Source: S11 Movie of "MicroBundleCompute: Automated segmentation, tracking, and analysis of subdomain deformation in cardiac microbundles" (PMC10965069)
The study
The authors present open-source software that tracks natural image texture in movies of engineered human heart tissue and computes displacement and strain across it.

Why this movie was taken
It is a sample software output for Example 1 of "Type 3" data: human iPSC-derived cardiomyocytes seeded with human mesenchymal stem cells in collagen, in a deformable PDMS well with cage-like attachment structures on its sides. The tissue was actuated from the right side by 0.5 Hz sawtooth pressure waves (about -6 kPa peak, equivalent to about 2.5% strain). Single panel: greyscale label-free image (probably brightfield), rotated so the tissue's long axis is horizontal. A grid marks 6 x 5 subdomains; each dot's colour gives average Green-Lagrange strain Ecc along the horizontal axis (positive, extension; negative, shortening), relative to the first frame of each beat. Blue is positive, red negative; white lies slightly below zero. Printed frames 46-342, beats 0-4; Type 3 acquisition was 30 Hz. No scale bar.

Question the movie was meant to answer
How does horizontal strain vary across the tissue and over time within each beat?

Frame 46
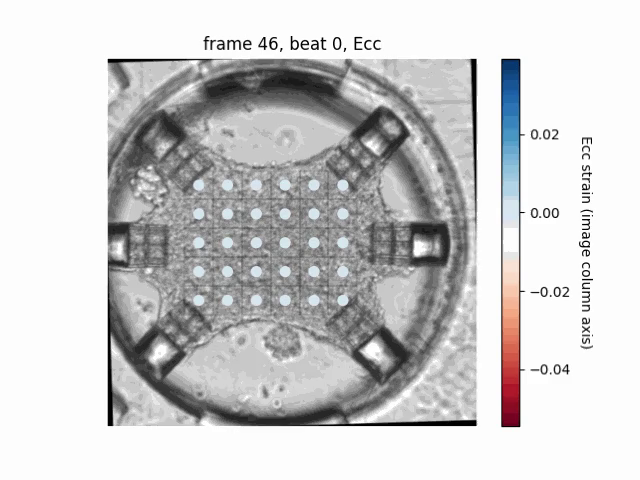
The system is a small sheet of engineered human heart muscle, slung between six cage-like anchors in a soft PDMS well. Cardiomyocytes supply the beat: in such cells, an action potential releases calcium and sarcomeres shorten, pulling on neighbours through cell junctions and on the collagen matrix. The mesenchymal stem cells probably compact and remodel that collagen. The tissue has filled the cages, and its free edges bow inward between them, the shape expected of a sheet under tension held at discrete points. A rounded cluster beyond the lower edge is probably cells that never joined the sheet.

The experiment adds an outside load: pressure waves move the right side every 2 s, about 60 frames at 30 Hz. The five labelled beats average about that length, so a "beat" here may be largely an actuation cycle. Ecc reports local lengthening or shortening along the long axis, but cannot by itself separate passive stretch from active contraction.

Every subdomain now reads near zero because this is the reference frame of beat 0. That does not mean the tissue is slack; the curved edges suggest resting tension. Differences that emerge from here will show how load and contraction are shared across the sheet.

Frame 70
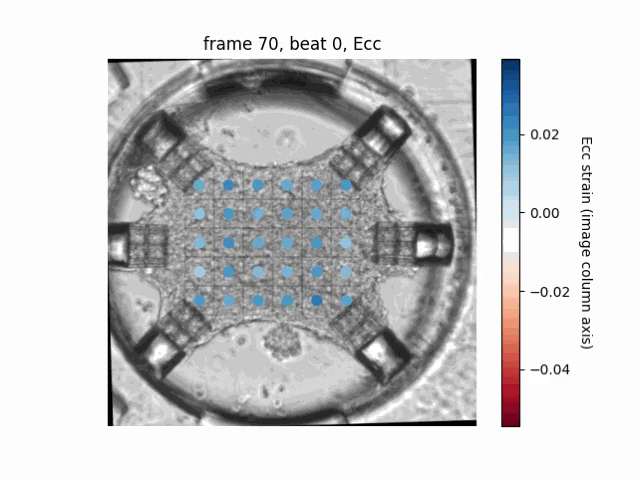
The muscle sheet is being stretched passively along its long axis as the pressure wave draws the right wall outward. Over about 0.8 s the right-hand cages shift away from the tissue at a steady pace while the left-hand ones hold still, and every subdomain climbs into extension, mostly about 1-2%. That slow, sheet-wide ramp fits the sawtooth load better than a twitch, which should shorten at least some regions; none falls below its starting length here. Collagen, cell junctions and, inside relaxed cardiomyocytes, titin probably share the load.

The stretch is uneven. At the right end, tissue facing the middle cage lengthens least, about 1%. At the left end the regions just above and below the middle cage lag most, also near 1%; they face the free edges between cages, where little pulls on them directly. The second and fifth columns and much of the upper and lower rows lengthen more, with the largest value, about 2.5%, near the lower right cage. The outer rows probably carry tension directly between diagonal cages. In heart muscle generally, such lengthening raises the force of the next contraction.

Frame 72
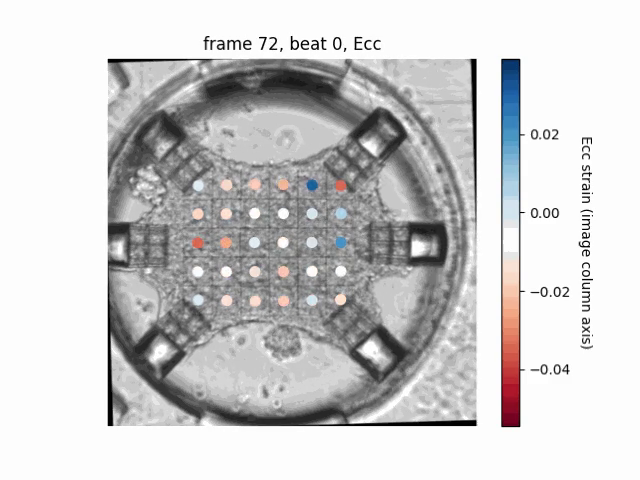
The muscle sheet recoils abruptly as the pressure load lets go, and its cardiomyocytes probably begin to contract at almost the same moment. The right wall and its cages snap inward within 67 ms, past where they stood at the start of this beat, so that reference was already a part-stretched state. Elastic unloading, probably of collagen and titin, explains most of this fast, broad loss of length. But the left cages, still throughout the ramp, now start to shift inward too, by about a twentieth of the right wall's travel. A passive sheet going slack would let them move outward, if at all, so muscle pulling on them is the better explanation.

Much of the middle and left of the sheet passes below its starting length, mostly to about -1 to -2%. Tissue at the left middle cage shortens most on that side, to about -3.5%, which contraction may be deepening. Beside the upper right cage, strong shortening abuts strong extension. This could be local buckling or uneven stiffness, but motion blur during the snap makes tracking error likely there.

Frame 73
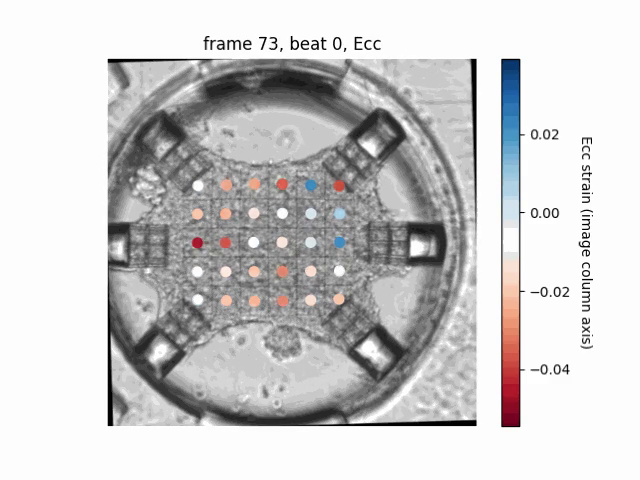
The sheet keeps unloading while its cardiomyocytes probably pull harder, and it is now clearly shorter than its starting length over most of its area. In one more frame (about 33 ms) the right cages move further inward, about a fifth as far as in the two frames before, so trailing wall recoil still explains much of the change. The left cages are also drawn further in toward the tissue. Both ends closing on the middle is what contraction adds to recoil.

Shortening deepens most at the left middle cage, to nearly -5%, in its inner neighbour, and in the outer rows of the fourth column, to about -3 to -3.5%. These regions may hold stronger or better-aligned muscle, or simply more compliant tissue.

The tissue facing the right middle cage remains about 2% extended although its anchor is moving inward. It could be a weaker zone stretched by shortening neighbours. But it and the opposed pair by the upper right cage date from the fast snap, and tracking errors made then would carry forward, so persistence alone does not make them biological.

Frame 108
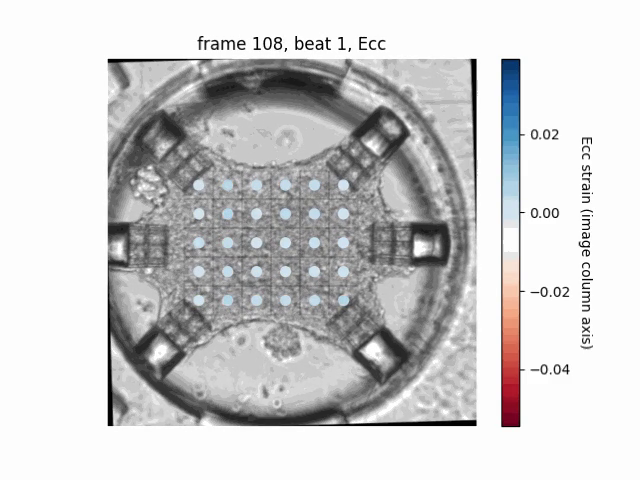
The cardiomyocytes complete a twitch, and then the pressure ramp slowly re-stretches the sheet. For about 0.2 s after the snap the left cages are drawn further inward, although the right wall has finished its recoil and started back out. Shortening deepens a little at the left middle cage, to just past -5%, and in the fourth column, to about -4%. The left cages then return fully, about 0.5 s after they first moved, and over the same moments tissue at the left middle cage lengthens rapidly to about -1.5%. Contraction and relaxation, probably as calcium is pumped away, explain anchors that move in and out while the right wall only creeps outward.

After that, recovery slows to the pace of the ramp, and most regions come back to within about 1% of their starting length. Tissue facing the right middle cage loses about half of its extension as its neighbours relax, so part of it was probably real stretching by contracting muscle.

The opposed pair by the upper right cage does not recover, staying near +3% and -4% late in the cycle, which favours tracking error over reversible strain. Beat 1 then starts from a new reference, so the uniform values, slightly above zero, partly reflect that reset and the continuing early stretch.

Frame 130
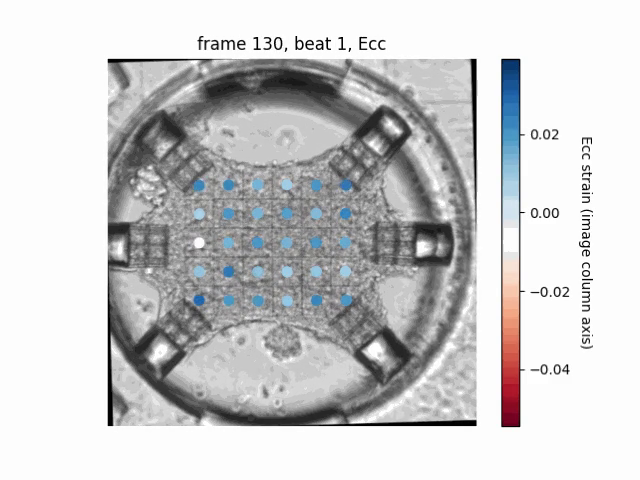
The sheet is stretched passively a second time, then its cardiomyocytes contract while the load still holds it out. For about 0.6 s the right cages creep outward, the left ones stay put, and every region lengthens smoothly to roughly 1-2%. The second and fifth columns again lead, and tissue facing the right middle cage and the regions flanking the left middle cage again lag, so this unevenness appears to be a stable property of the tissue and its attachments.

In the last 0.1 s the strain redistributes. Tissue at the left middle cage falls to just below its starting length and much of the fourth column gives up stretch, while three corners lengthen further, to about 2.5-3%. All three left cages are pulled inward, the lower right cage is drawn slightly back toward the tissue, and the outward creep of the right middle cage stops. Anchors at both ends yielding toward the middle, before the wall is released, is the mark of active pulling: stronger muscle shortens and stretches its neighbours.

This inward pull begins about 58 frames (1.93 s) after the one in beat 0, which came with the snap.

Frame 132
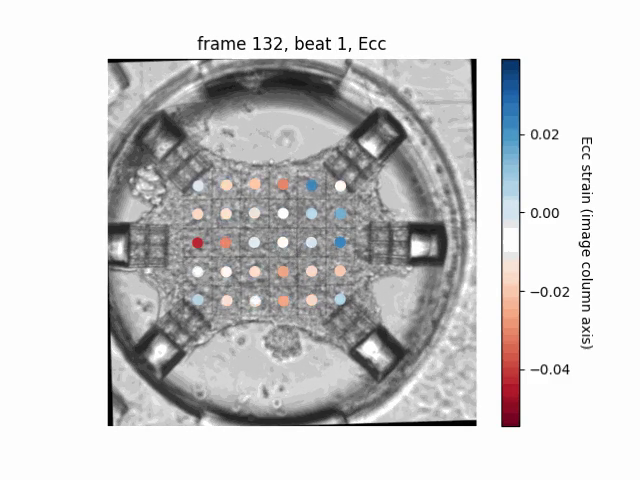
The already contracting sheet unloads abruptly as the right wall snaps back for a second time. The right cages jump inward within 67 ms, and most regions fall from 1-2% extension to at or below their starting length. The snap comes 60 frames (2 s) after the last, matching the 0.5 Hz load, so the pressure wave sets its timing and elastic recoil of collagen and titin probably dominates the broad loss. The left cages stay drawn inward, and the upper and lower ones are pulled a little further, so the muscle is still pulling beneath the recoil.

Tissue at the left middle cage again shortens most, to about -4.5%, and its inner neighbour reaches about -3%. They lie beside sharply imaged anchors and began shortening before release, so this looks like a real contracting zone.

Tissue facing the right middle cage had begun to extend before the snap, to about 1.5%, and now reads a little over 2%, after a brief higher peak in the motion-blurred frame. That peak is probably inflated by blur, but part of the extension predates it.

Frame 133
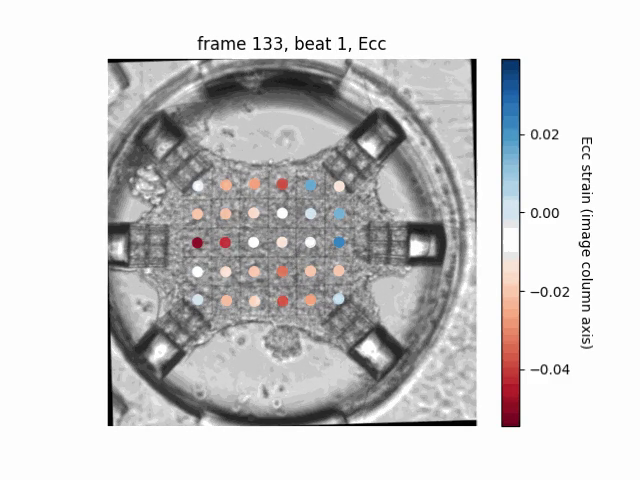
The sheet finishes unloading more slowly than in the snap, while its cardiomyocytes probably still contract. The right cages edge further inward in this 33 ms, and the upper and lower left cages are pulled in a little more, so trailing wall recoil and active pulling both shorten the tissue. Tissue by the left middle cage reaches about -5%, its inner neighbour about -4%, and the fourth column's outer rows near -4%. The regions already shortest give up most length, as strong or compliant zones would.

The pattern closely repeats that of one load cycle (60 frames) earlier, so the same regions shorten each time. The timing does not repeat exactly: this cycle's contraction began about two frames before the wall let go, and the previous one began with it. A cell rhythm slightly faster than the load would do this, though one interval is too few to be sure.

Tissue below the upper right cage is still extended but now shortens along with its neighbours, which would fit a tracking offset acquired in the snap and carried forward. Tissue by the right middle cage barely changes.

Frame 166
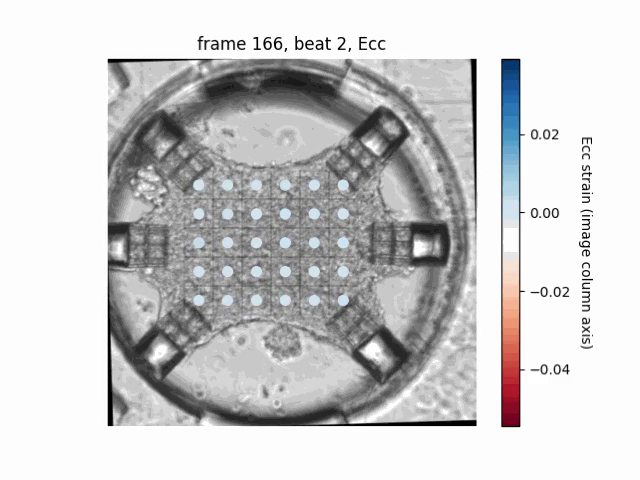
The cardiomyocytes relax, and only then does the wall's ramp slowly restore the sheet's length. Shortening holds for about 0.2 s, deepening slightly in the fourth column. Then, over roughly 0.4 s, tissue at the left middle cage recovers from about -5% to near -1%, and the fourth column's outer rows from about -4% to near -1%. The left cages, drawn inward throughout the contraction, return to rest in the first half of that recovery. After that the gain is slow, while the right cages have crept outward at a roughly even pace. A steadily moving wall explains the slow phase but neither the fast one nor the release of the far anchors, which probably reflect falling force as calcium is pumped away; viscoelastic recovery could contribute.

Tissue facing the right middle cage gives up extension, from about 2.5% to 1%, as those regions lengthen. That fits weaker tissue stretched by contracting neighbours. The opposed pair by the upper right cage does not recover, so it remains suspect.

Beat 2 now begins with strain reset to zero, not with the tissue suddenly evening out.

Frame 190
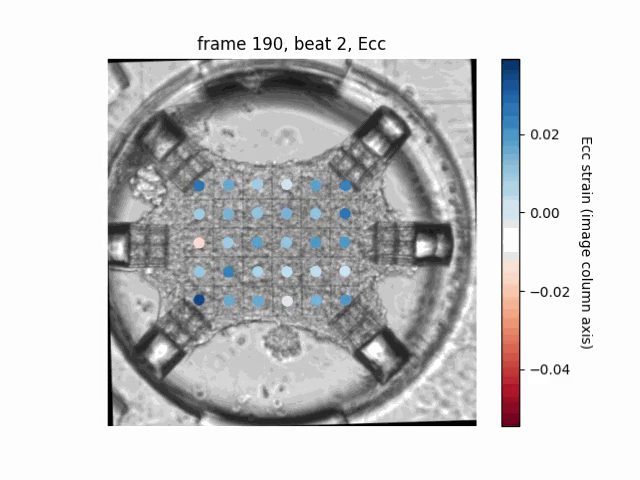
The cardiomyocytes contract again near the end of the stretch, before the wall lets go. For about 0.67 s the right cages creep outward and every region lengthens to roughly 1-2%, the passive loading seen before. Then, within 0.13 s, tissue at the left middle cage drops to about -1.5% and the fourth column's outer rows fall to around zero or just below, while the left corners and upper right lengthen to about 2.5-3.5%.

The left cages are pulled inward, the lower right cage is drawn slightly back and the right middle cage stops advancing. So the muscle bends all its soft anchors a little, while the sheet's overall length hardly changes and some regions shorten by stretching others.

The pull begins about 58 frames (1.93 s) after the last one, the same interval as before, whereas the snaps come every 60. Contraction therefore starts about two frames earlier in each load cycle. A trigger at a fixed amount of stretch would keep step with the load, so an independent rhythm near 0.52 Hz, spontaneous or separately paced, is more likely.

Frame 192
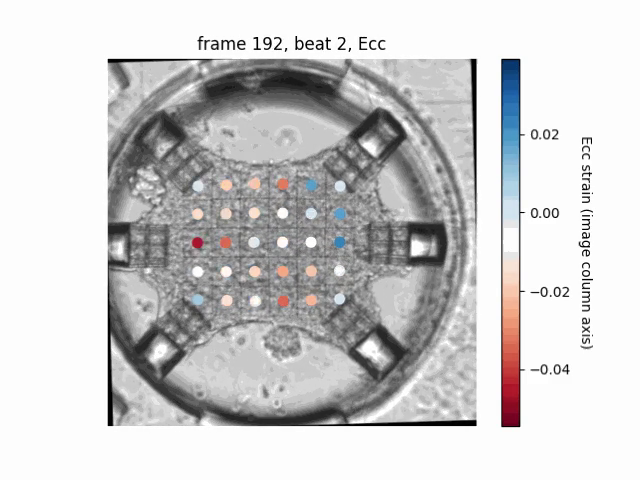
The right wall snaps back a third time, 60 frames (2 s) after the last, and unloads a sheet that is already contracting. The right cages jump inward within 67 ms, and most regions lose about 2-4% of strain. The loss is broadly shared, so the regions that had begun shortening end up shortest: tissue at the left middle cage falls from about -1.5% to nearly -5%, and the fourth column's outer rows from near zero to about -3 to -3.5%.

Uneven contraction probably sets part of the pattern, and elastic recoil of collagen and titin adds to it. The left middle cage, which the contracting sheet had pulled inward, springs partway back as the wall comes in, because tension along the long axis drops. The upper and lower left cages stay drawn in, so the muscle has not relaxed.

Tissue facing the right middle cage rises from about 2% to above 3% in the motion-blurred frame, then settles near 2.3%. Contracting neighbours probably stretch it, with the brief peak inflated by blur. The opposed pair near the upper right cage is much weaker than in beat 0, about 1.7% beside nearly zero, so its earlier strength was probably tracking error.

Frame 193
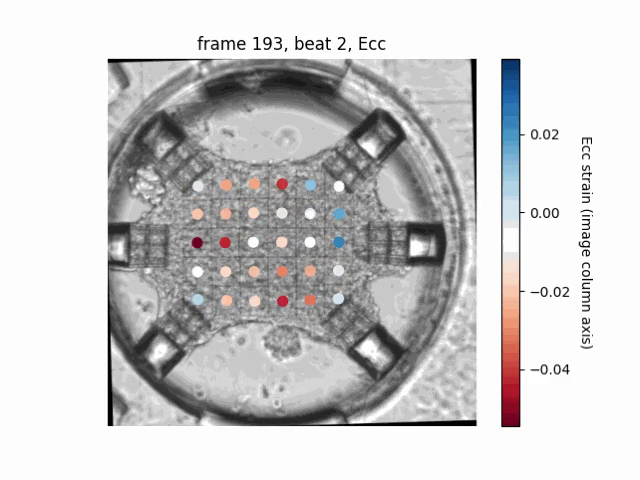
The sheet takes up the last of the wall's recoil while the contraction holds. In 33 ms the right cages edge further inward, and most regions lose roughly another 0.5-1% of strain. The left middle cage tissue passes -5%, while its inner neighbour and the fourth column's outer rows reach about -4%. The left cages stay drawn in but move no further, so muscle pull has probably levelled off, and trailing recoil explains this step best. In the two earlier cycles, in which contraction began later in the load cycle, those cages were still being pulled in at this moment.

The same spatial pattern now appears at this phase in three cycles, although the twitch beneath it has shifted by about two frames each time. The pattern therefore belongs to the tissue rather than to one exact timing of load and contraction. Tissue facing the right middle cage stays a little over 2% extended as its neighbours shorten, consistent with being held stretched by them. The two regions by the upper right cage fall together, keeping their difference.

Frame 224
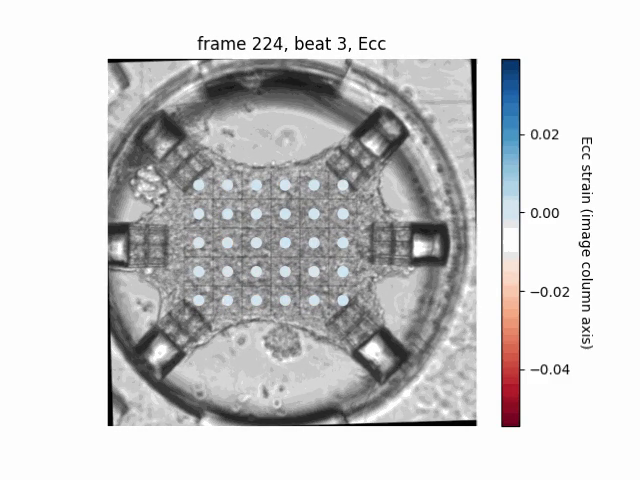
The cardiomyocytes relax over about 0.3 s, after which the ramp slowly re-stretches the sheet. Shortening holds for about 0.17 s, then tissue at the left middle cage recovers from beyond -5% to about -3% within another 0.17 s and continues toward zero, alongside the fourth column's outer rows. The left cages swing back to rest over the same moments.

As these regions lengthen, the left corners, the upper right corner and tissue facing the right middle cage lose length. That reverses the exchange seen before the snap, and a slowly moving wall should not produce such opposite changes or free the far anchors, so this is relaxation. From first pull to full release of the left cages takes about 0.55 s, plausible for a human iPSC-derived cardiomyocyte twitch; uneven viscoelastic recovery could add to the slow tail.

Relaxation, like onset, comes about 58 frames after the previous one, so the whole twitch has moved earlier in the load cycle rather than lengthening. The pair by the upper right cage widens, so real redistribution may overlie any tracking error there. Near-uniform strain at beat 3 is the new reference.

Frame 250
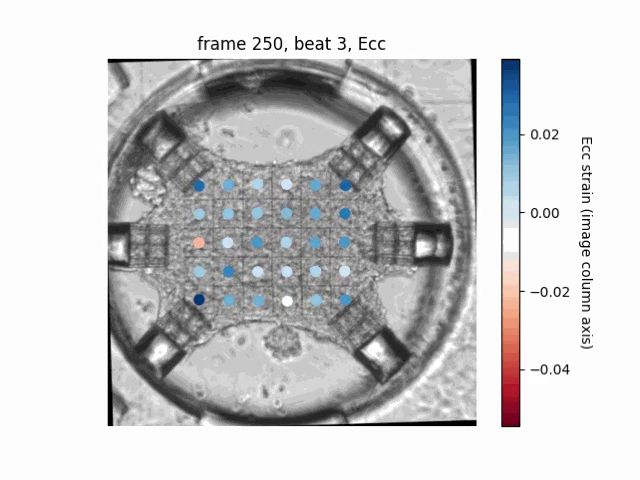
The cardiomyocytes contract before release again, and further ahead of it than in earlier cycles. For about 0.67 s the right cages creep outward and every region stretches smoothly to roughly 0.5-2%. Then, over 0.2 s and with those cages still held out, tissue at the left middle cage shortens past its starting length to about -2.3%, and the fourth column's outer rows fall to around zero or just below. The left corners and upper right lengthen to about 3-4%, as they would if pulled by contracting neighbours. The left cages are drawn inward, now by about a tenth of the right wall's full travel, and the right ones stop advancing or yield slightly.

At this same point in the two previous load cycles, the left middle tissue had reached only about -0.7% and then -1.5%. The cause is timing: the pull begins 58 frames (1.93 s) after the last one for the third time running, against 60 for the load. The muscle has therefore had about two frames longer to contract each time. Its rhythm runs on its own clock, so a trigger at a fixed stretch is unlikely.

Tissue facing the right middle cage also gains extension while sharply imaged, which supports real stretching there.

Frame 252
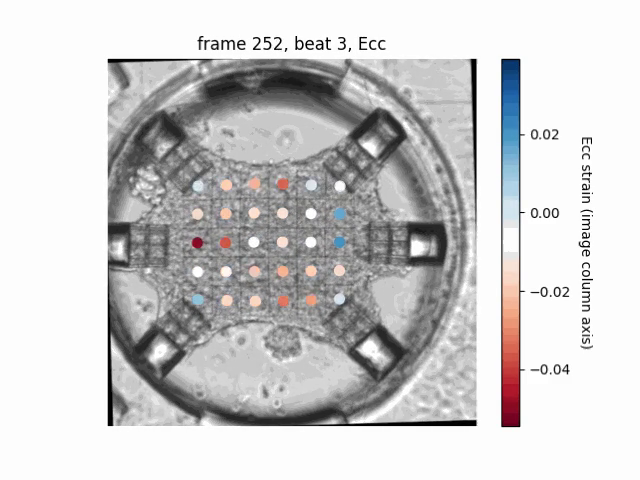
The right wall snaps back a fourth time, again 60 frames (2 s) after the last, and lets an already contracting sheet shorten quickly. The right cages jump inward within 67 ms, and most regions lose about 1-4% of strain. Such broad, fast loss is mainly elastic unloading, laid over the uneven contraction: tissue at the left middle cage goes from about -2.3% to just past -5%, and the fourth column's outer rows reach about -3 to -3.5%. The left middle cage springs halfway back as long-axis tension drops, while the upper and lower left cages remain drawn in by active muscle.

The left middle tissue began this snap shorter than in the previous cycle yet ends about equally short. Stronger contraction should probably have driven it further, so this agrees with a twitch of similar strength starting earlier, although each beat has its own reference.

Tissue facing the right middle cage stays near 2% extended, with a small peak only in the motion-blurred frame. By the upper right cage, the two regions that read oppositely in beat 0 now both lie slightly below their starting length, so that opposition was probably tracking error rather than a fixed tissue defect.

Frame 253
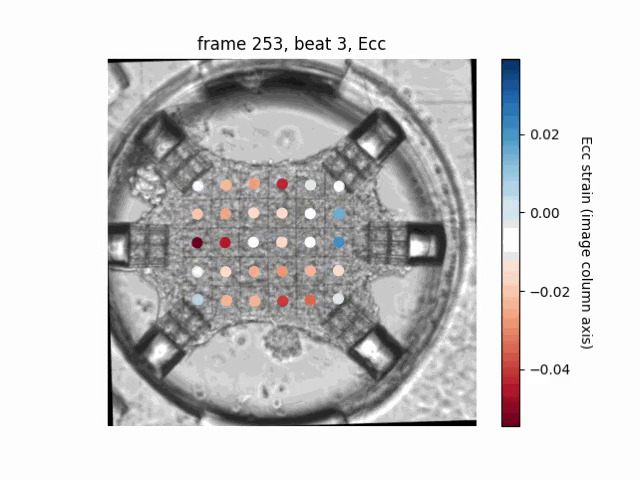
The sheet takes up the last of the wall's recoil, and shortening deepens while the contracted pattern stays the same. In 33 ms the right cages edge slightly inward, and most shortened regions lose roughly another 0.5-1%: the upper and lower rows of the fourth column reach about -4%, the inner neighbour of the left middle cage tissue falls to about -4.5%, and the tissue at that cage goes slightly further past -5%.

The left cages stay drawn in but no longer move inward, so the muscle has probably reached its plateau and is not pulling harder. Trailing elastic recoil therefore probably drives this step, as in the third cycle. The uneven shares may still reflect contracting or more compliant tissue.

Tissue facing the right middle cage stays near 2% extended, neither unloading with the wall nor stretching further. Most of that extension was there before the snap, so tension from shortening neighbours explains it better than an error made in the blurred frame.

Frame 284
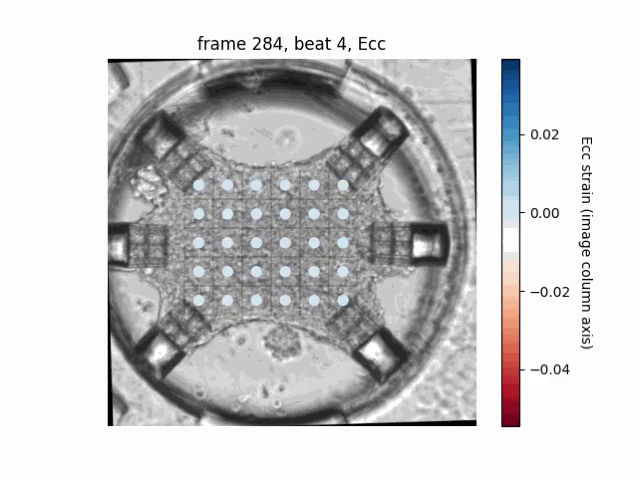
The cardiomyocytes relax earlier in the load cycle this time, matching their earlier start. The left cages begin to swing back only about 0.1 s after the wall settles, sooner than in the previous cycles, and the fourth column's outer rows are already easing from about -4% to -3%. Tissue at the left middle cage holds near -5% slightly longer, lengthens quickly to about -2% over the next 0.2 s, and then recovers at the pace of the ramp as the right cages creep outward.

Its fast recovery comes about 58 frames after the last one, the same interval as the onset. Start and end move together, so a twitch of nearly constant length, about 0.55 s, is drifting ahead of the 0.5 Hz load. A merely stronger contraction would not relax sooner.

As those regions lengthen, the upper right corner shortens to nearly -3% before partly recovering, the lower left corner dips to about -1.5%, and tissue facing the right middle cage loses most of its extension. These reversible changes in sharp frames support real redistribution as contracting tissue stops stretching its neighbours. Beat 4 then resets strain to zero.

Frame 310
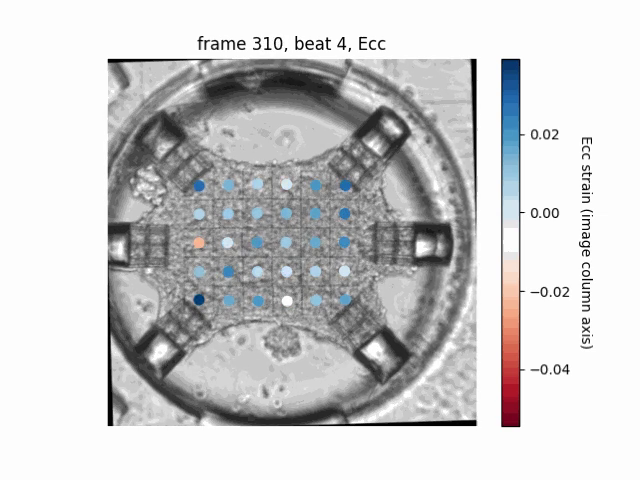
The cardiomyocytes contract again while the right cages are still held out. For about 0.6 s the ramp stretches every region smoothly to roughly 0.5-2%. Then, within 0.13 s, tissue at the left middle cage swings from about 1.3% extension to nearly -2%, and it levels off at about -2.4% over the next 0.07 s. The left cages follow the same course, drawn inward and then holding. That quick start and plateau are a twitch reaching its limit against the anchors, whereas the load is a steady ramp; the right middle cage's outward creep slows from the moment the pull begins.

The fourth column's outer rows give up their stretch, the lower one falling just below its starting length. Meanwhile the lower left corner reaches nearly 4%, and the upper corners and the tissue facing the right middle cage lengthen to about 2-3%. Stronger or better-aligned muscle is probably stretching weaker neighbours, since the anchors barely let the whole sheet shorten.

The pull again begins 58 frames after the last. At this load phase the left middle tissue is hardly shorter than one cycle earlier, because the twitch has already levelled off; the rhythm is still advancing on the load.

